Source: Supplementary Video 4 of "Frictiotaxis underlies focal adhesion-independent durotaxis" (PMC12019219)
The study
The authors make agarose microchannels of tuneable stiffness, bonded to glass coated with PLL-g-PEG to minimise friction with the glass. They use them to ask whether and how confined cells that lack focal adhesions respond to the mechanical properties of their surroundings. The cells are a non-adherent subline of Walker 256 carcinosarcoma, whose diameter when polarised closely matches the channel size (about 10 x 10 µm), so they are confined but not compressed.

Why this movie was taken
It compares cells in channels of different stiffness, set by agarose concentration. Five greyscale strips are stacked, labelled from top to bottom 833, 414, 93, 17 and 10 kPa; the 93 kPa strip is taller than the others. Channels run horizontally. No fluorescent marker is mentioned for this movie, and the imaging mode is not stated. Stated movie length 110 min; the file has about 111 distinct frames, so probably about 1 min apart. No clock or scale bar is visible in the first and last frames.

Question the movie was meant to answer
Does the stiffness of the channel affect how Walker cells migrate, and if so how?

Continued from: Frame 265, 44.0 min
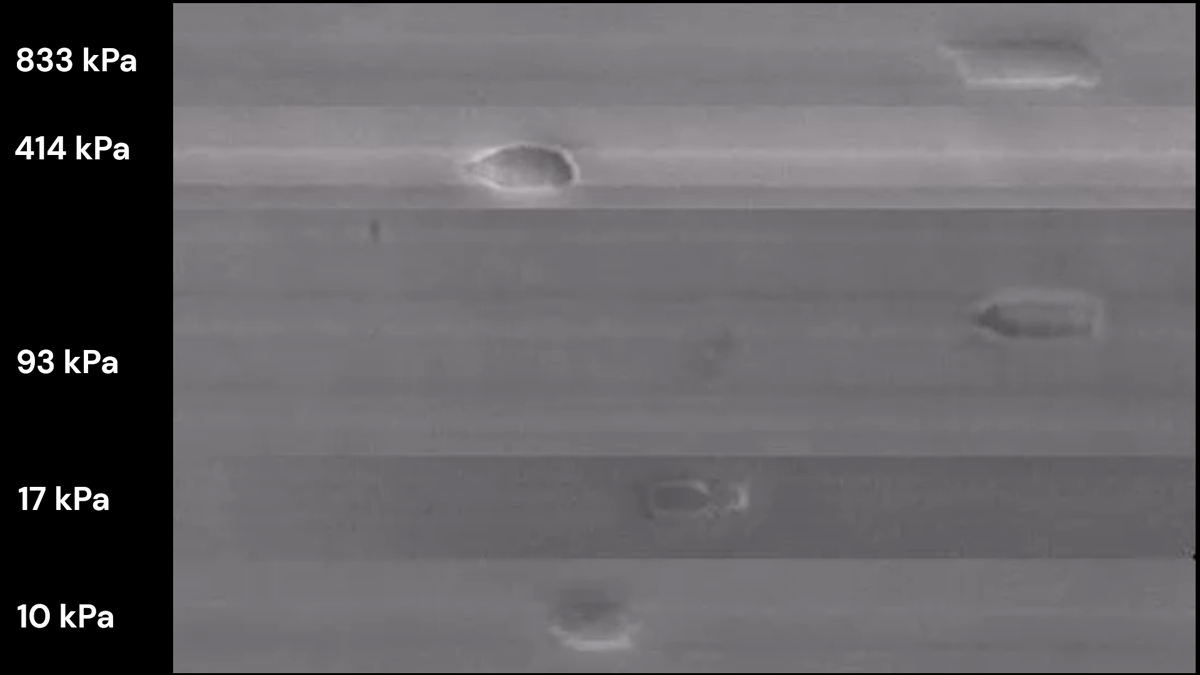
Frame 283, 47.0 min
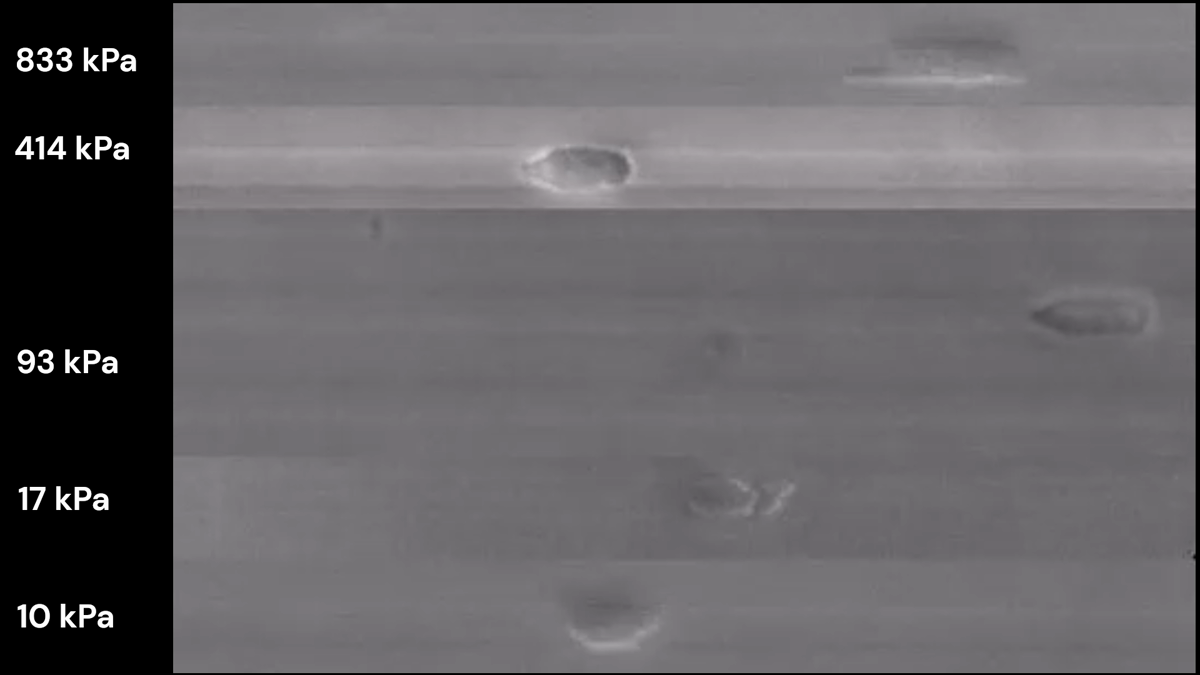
The 17 kPa cell travels well despite a renewed neck, moving about 80% as far as the 93 and 414 kPa cells, which tie at roughly half a body length in 3 minutes. Its front is a rounded knob at 46 minutes, probably a bleb, then an oblique, narrow lobe beyond a clear constriction. Any easing of the neck was therefore brief, and I would drop my claim that a narrow front slows this cell. Traction probably comes mainly from the broader body behind it, though cortical flow is not visible.

The reversed 833 kPa cell remains fastest, its rear advancing about a third farther than theirs. Its front pauses as the rear catches up, squares off across the channel, then sends a thin process along the opposite wall. The steady rear amid this remodelling suggests sustained contraction rather than pulling by the process.

The 10 kPa cell covers only about a third of the 414 kPa cell's distance, so the softest channel stays slowest, with one cell.

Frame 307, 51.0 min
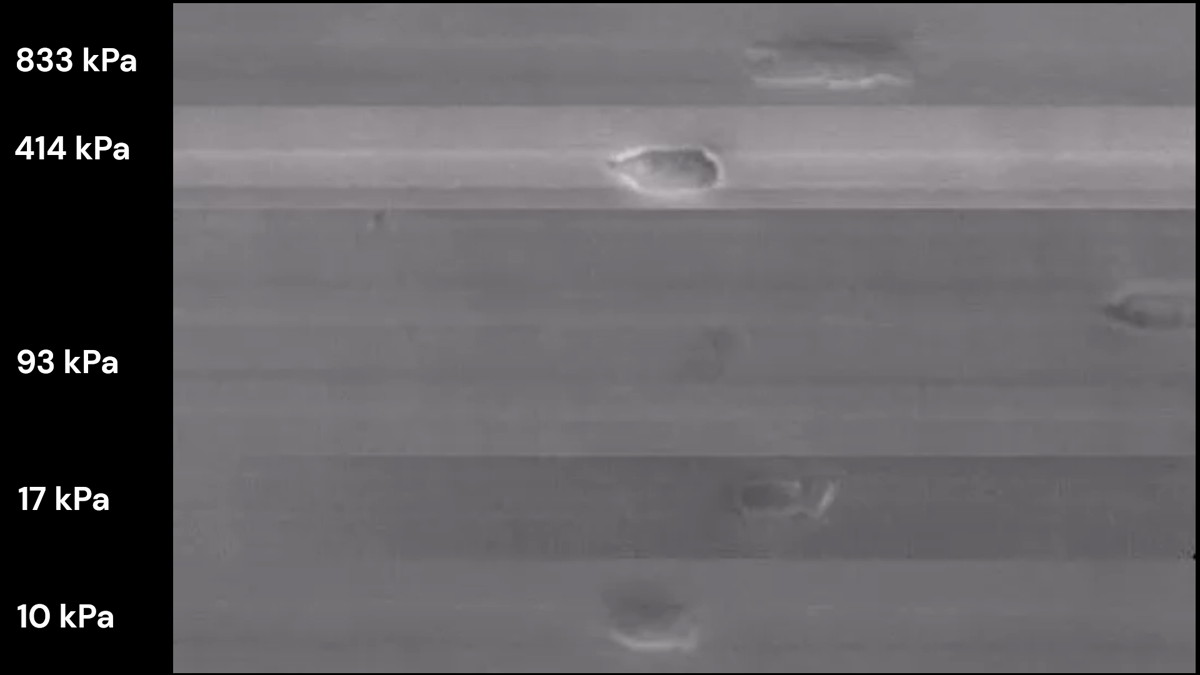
Speed again follows wall stiffness across all five cells, with each rear advancing at a nearly even pace. Over 4 minutes the 414 kPa cell travels about four-fifths of its length. The reversed 833 kPa cell's rear goes roughly a third farther, the 93 kPa cell's a little over 80% as far, the 17 kPa cell's about half and the 10 kPa cell's slightly less. The spread is only about threefold, and the 17 kPa cell's near tie with the stiffer channels was temporary.

The 833 kPa front stalls at first while the rear keeps its pace. The cell then pushes a point along the opposite wall and fills out its front across the channel. Steady rear advance during a frontal pause again suggests sustained contraction and cortical flow along the body. The 93 kPa cell's front leaves view near 49 minutes, so only its rear can still be compared.

The 17 kPa cell swaps several frontal knobs, probably blebs, for an oblique lobe beyond its neck without changing length much. This supports traction from its body rather than its changing front.

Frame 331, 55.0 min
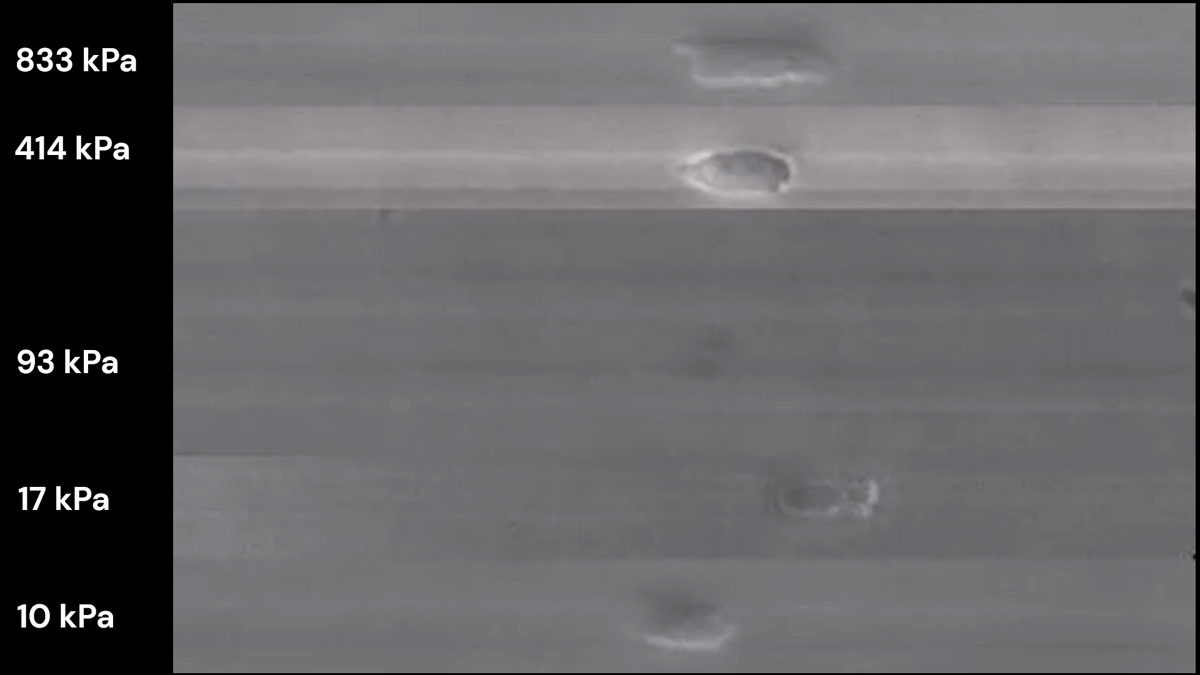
The cells fall into two speed groups. The reversed 833 kPa cell and the 414 and 93 kPa cells each carry their rears forward about two-thirds of the 414 kPa cell's length, the 833 kPa cell slightly farther, while the 17 and 10 kPa cells cover about half that. This supports weak dependence on stiffness above roughly 93 kPa, with one cell each. The 93 kPa cell is now leaving view, so that comparison ends.

The 833 kPa front lags, then sends a thin process along one wall, and the blunter front behind it partly catches up. Its rear advances evenly throughout and the cell shortens slightly, again suggesting contraction and cortical flow along the body, not pulling by the process.

The 414 kPa cell forms knobs, probably blebs, first at one wall side and later at the other. Its front and rear surge together in the last step; the others do not, so this may be a real burst or a skipped frame in that strip.

The 17 kPa cell's front changes from an oblique lobe to a broader, knobbed end beyond its neck, without a clear change in pace.

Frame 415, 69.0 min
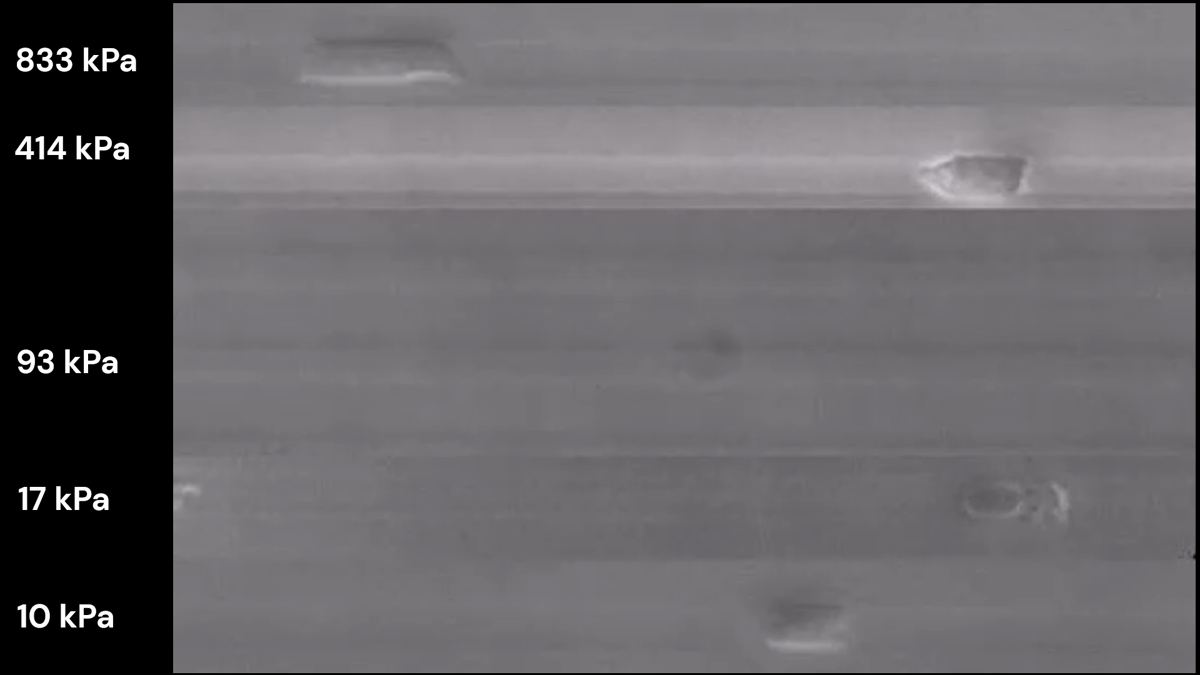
The four remaining cells again rank with wall stiffness. Over 14 minutes the 414 kPa cell travels about two body lengths, the reversed 833 kPa cell half as far again, the 17 kPa cell about three-quarters as far and the 10 kPa cell half. The gap at the top weakens my plateau idea, although different individuals are now being compared.

The soft pair diverges partway through. After about 62 minutes the 17 kPa cell speeds up and roughly matches the 414 kPa cell, while the 10 kPa cell falls to less than half its earlier pace. Neither change comes as a single jump, so cell-intrinsic fluctuation, perhaps in cortical contractility, is more likely than a break in either recording. The 10 kPa cell's front lags its rear and the cell shortens, suggesting that protrusion falters as the rear keeps contracting.

The 17 kPa cell accelerates while its front cycles between one lobe and several probable blebs beyond a persistent neck, again implicating body traction. A second cell's leading end has entered this channel since about 65 minutes.

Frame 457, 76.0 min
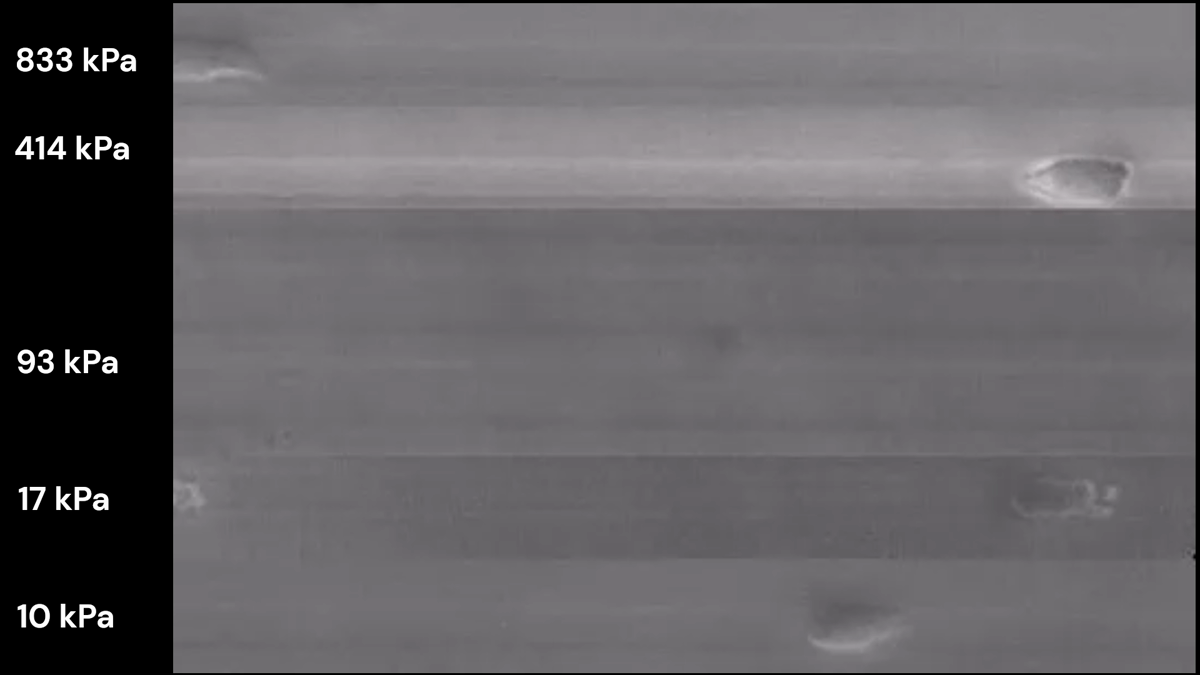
The 833 kPa cell migrates nearly twice as far as the 414 kPa cell, which covers about nine-tenths of its length in 7 minutes. Each soft-channel cell travels about half as far as the 414 kPa cell. This further weakens my plateau idea, though with one cell compared per stiffness.

The 414 kPa cell hesitates near 71 minutes, then recovers as its front slants into a point along one wall and blunts again, while its tapered rear persists. Contraction and cortical flow probably keep driving the body through this remodelling.

The 17 kPa cell largely loses its neck by 73 minutes without lengthening, probably as cytoplasm moves into the front lobe, and later carries small knobs. Its neck was therefore not permanent. The second 17 kPa cell reshapes its visible front but barely advances, so protrusion alone is insufficient.

The 10 kPa cell creeps until about 74 minutes, then extends a tapered front along one wall and lengthens by about a tenth, and its rear follows by 76 minutes: protrusion has resumed, supporting its earlier slowing as a temporary fluctuation.

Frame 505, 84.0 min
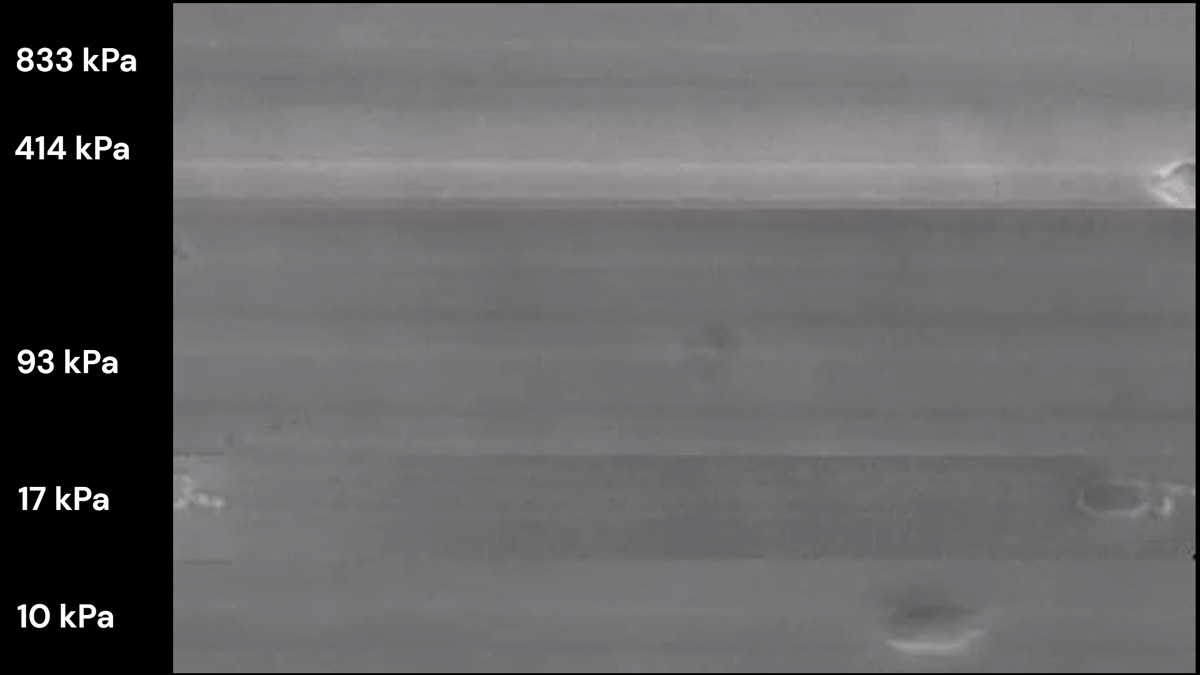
The 10 kPa cell recovers its drive and slightly outpaces the 17 kPa leader, again showing that individual fluctuation can overturn the order within the soft group. Over 8 minutes its front advances about 60% as far as the 414 kPa cell, which travels just over one body length, and its rear a little less. The cell therefore lengthens only slightly while its front fills out from a taper, suggesting that protrusion and rear contraction are nearly balanced again.

The 833 kPa cell leaves view by 80 minutes, its trailing end still moving fastest. The 414 kPa cell keeps its tapered rear until its front leaves view near 80 minutes.

The 17 kPa leader loses its neck near 80 minutes, presenting a broad rounded front, then constricts again beyond a knobbed lobe, probably blebbing, and by 84 minutes sends a thin process ahead along one wall. Its body moves about half as far as the 414 kPa cell. The follower's knobbed front extends only modestly, and its rear remains out of view.

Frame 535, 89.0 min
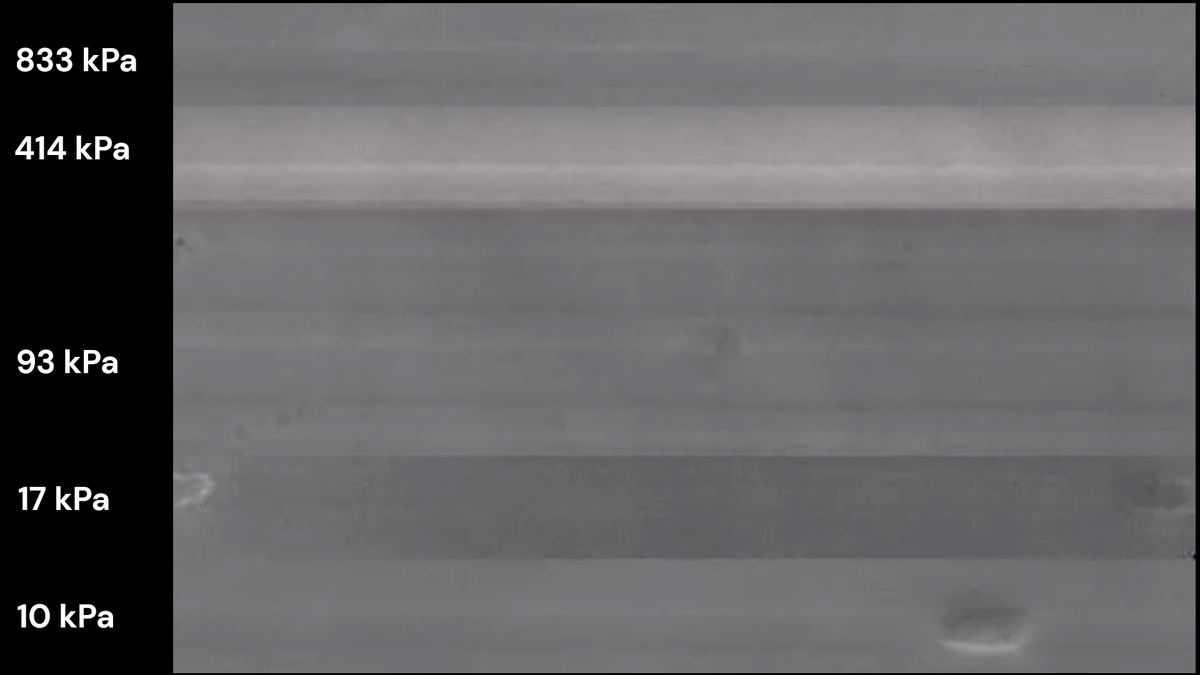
The remaining cells now let only the two softest channels be compared, and the 10 kPa cell again slightly outpaces the 17 kPa leader. Its rear advances about half its body length in 5 minutes, the leader's about four-fifths as far. Individual fluctuation therefore still outweighs the small stiffness difference here. The 414 kPa cell's rear moves nearly twice as fast as either before leaving view by 87 minutes.

The 10 kPa cell first advances its front, which rounds out from a point, then its rear catches up and the cell shortens slightly. Protrusion and rear contraction may be alternating, with cortical flow still driving the body.

The 17 kPa leader's rear keeps advancing while its visible front nearly stalls. Its neck and lobe are no longer distinct, so the body may have absorbed them, but fading contrast and the nearby field edge leave this uncertain. The follower's front knobs merge into one lobe that withdraws slightly: its protrusions are not yielding net advance.

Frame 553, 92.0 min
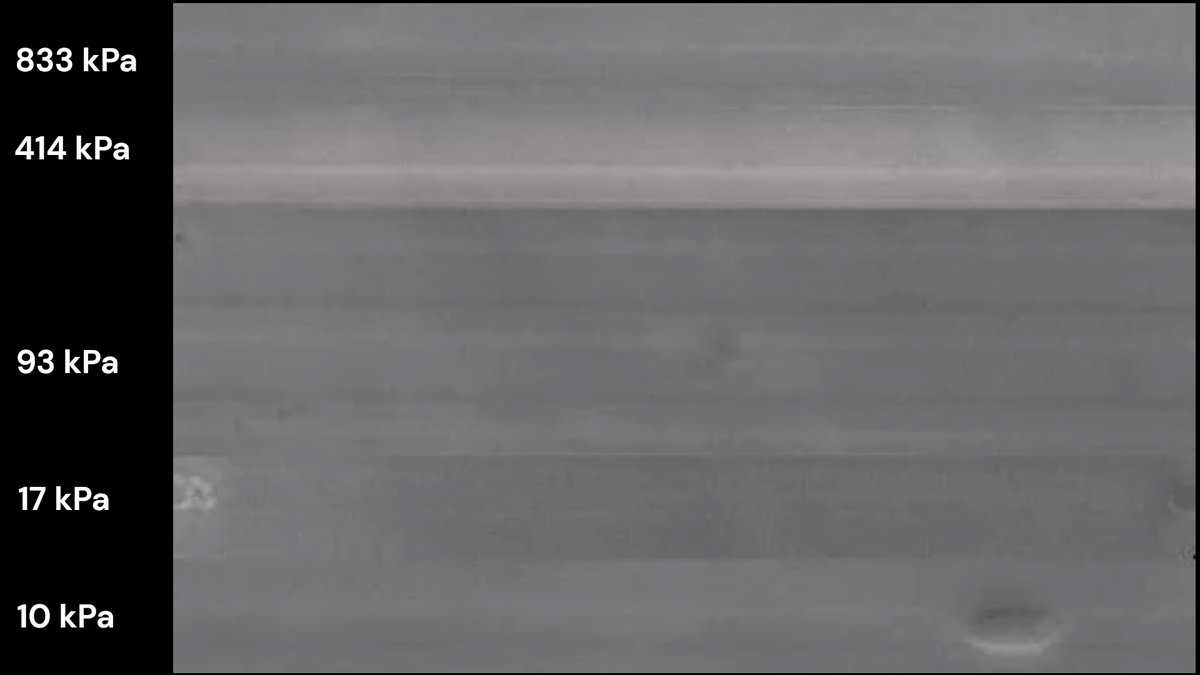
The order within the soft pair flips again: the 17 kPa leader's rear now advances more than one and a half times as far as the 10 kPa cell, which covers just over a quarter of its own length in 3 minutes. The lead does not come from one burst: the leader's rear keeps moving through all three minutes and slows in the last, while the 10 kPa cell briefly hesitates in the second. The leader's front has left view, so rear retraction cannot be told from whole-cell travel.

The 10 kPa cell carries its front and rear forward almost equally and keeps its length, so the slight shortening seen before has not continued. Protrusion and rear contraction look balanced again, probably with cortical flow still driving the body.

The 17 kPa follower's front withdraws slightly, then returns to about where it began while its single lobe breaks into a broader cluster of knobs, probably blebs. Its membrane stays active without net advance, again suggesting that protrusion alone does not propel it; its rear remains unseen.

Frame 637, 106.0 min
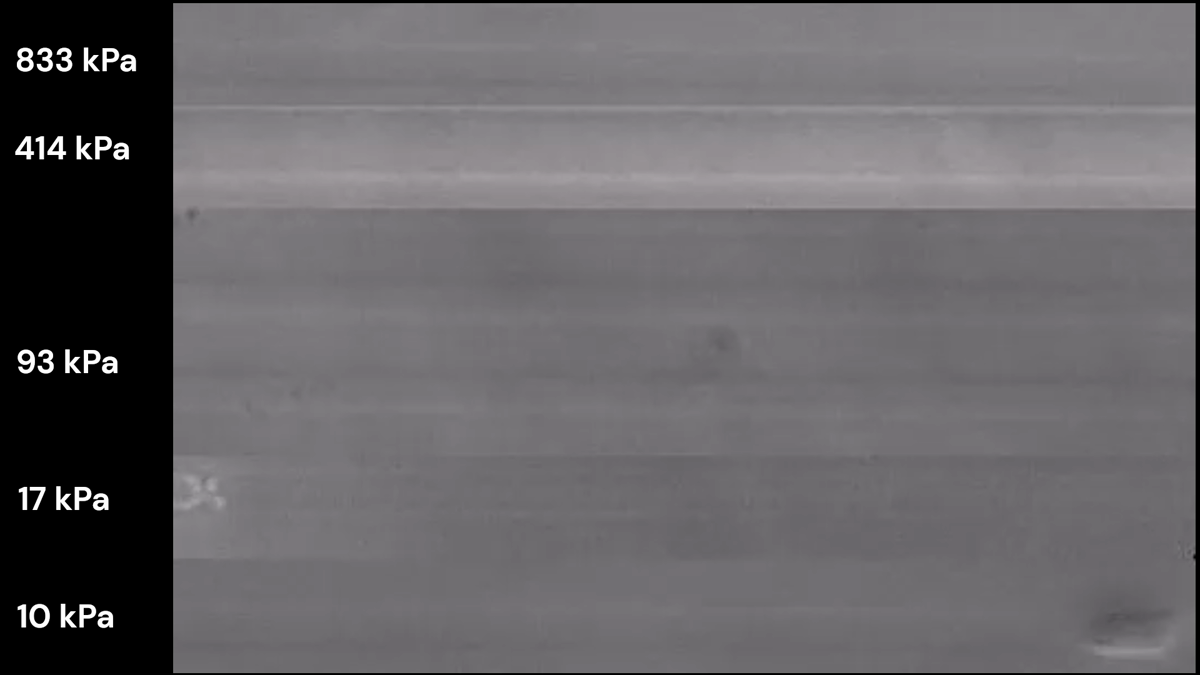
The 10 kPa cell slows and then speeds up without losing polarity, another sign that soft walls do not set one fixed speed. It creeps about a quarter of its length over the first 7 minutes, then covers nearly a full length in the next 7, somewhat faster than before the slowdown. Front and rear advance together in the fast phase, so the whole body travels rather than stretching. Cortical flow or its grip on the wall has probably strengthened, though no other travelling cell remains to rule out uneven frame timing.

The 17 kPa leader leaves view by about 94 minutes. The follower's front only shifts back and forth, but its knobs keep regrouping, from a cluster to a rounded outline to a crossed pair, consistent with continuing bleb turnover. Its leading end has barely progressed for over half an hour in a channel the leader crossed, so stiffness alone cannot explain its stall. Weak polarity or a trapped rear are possible, but its body remains unseen.

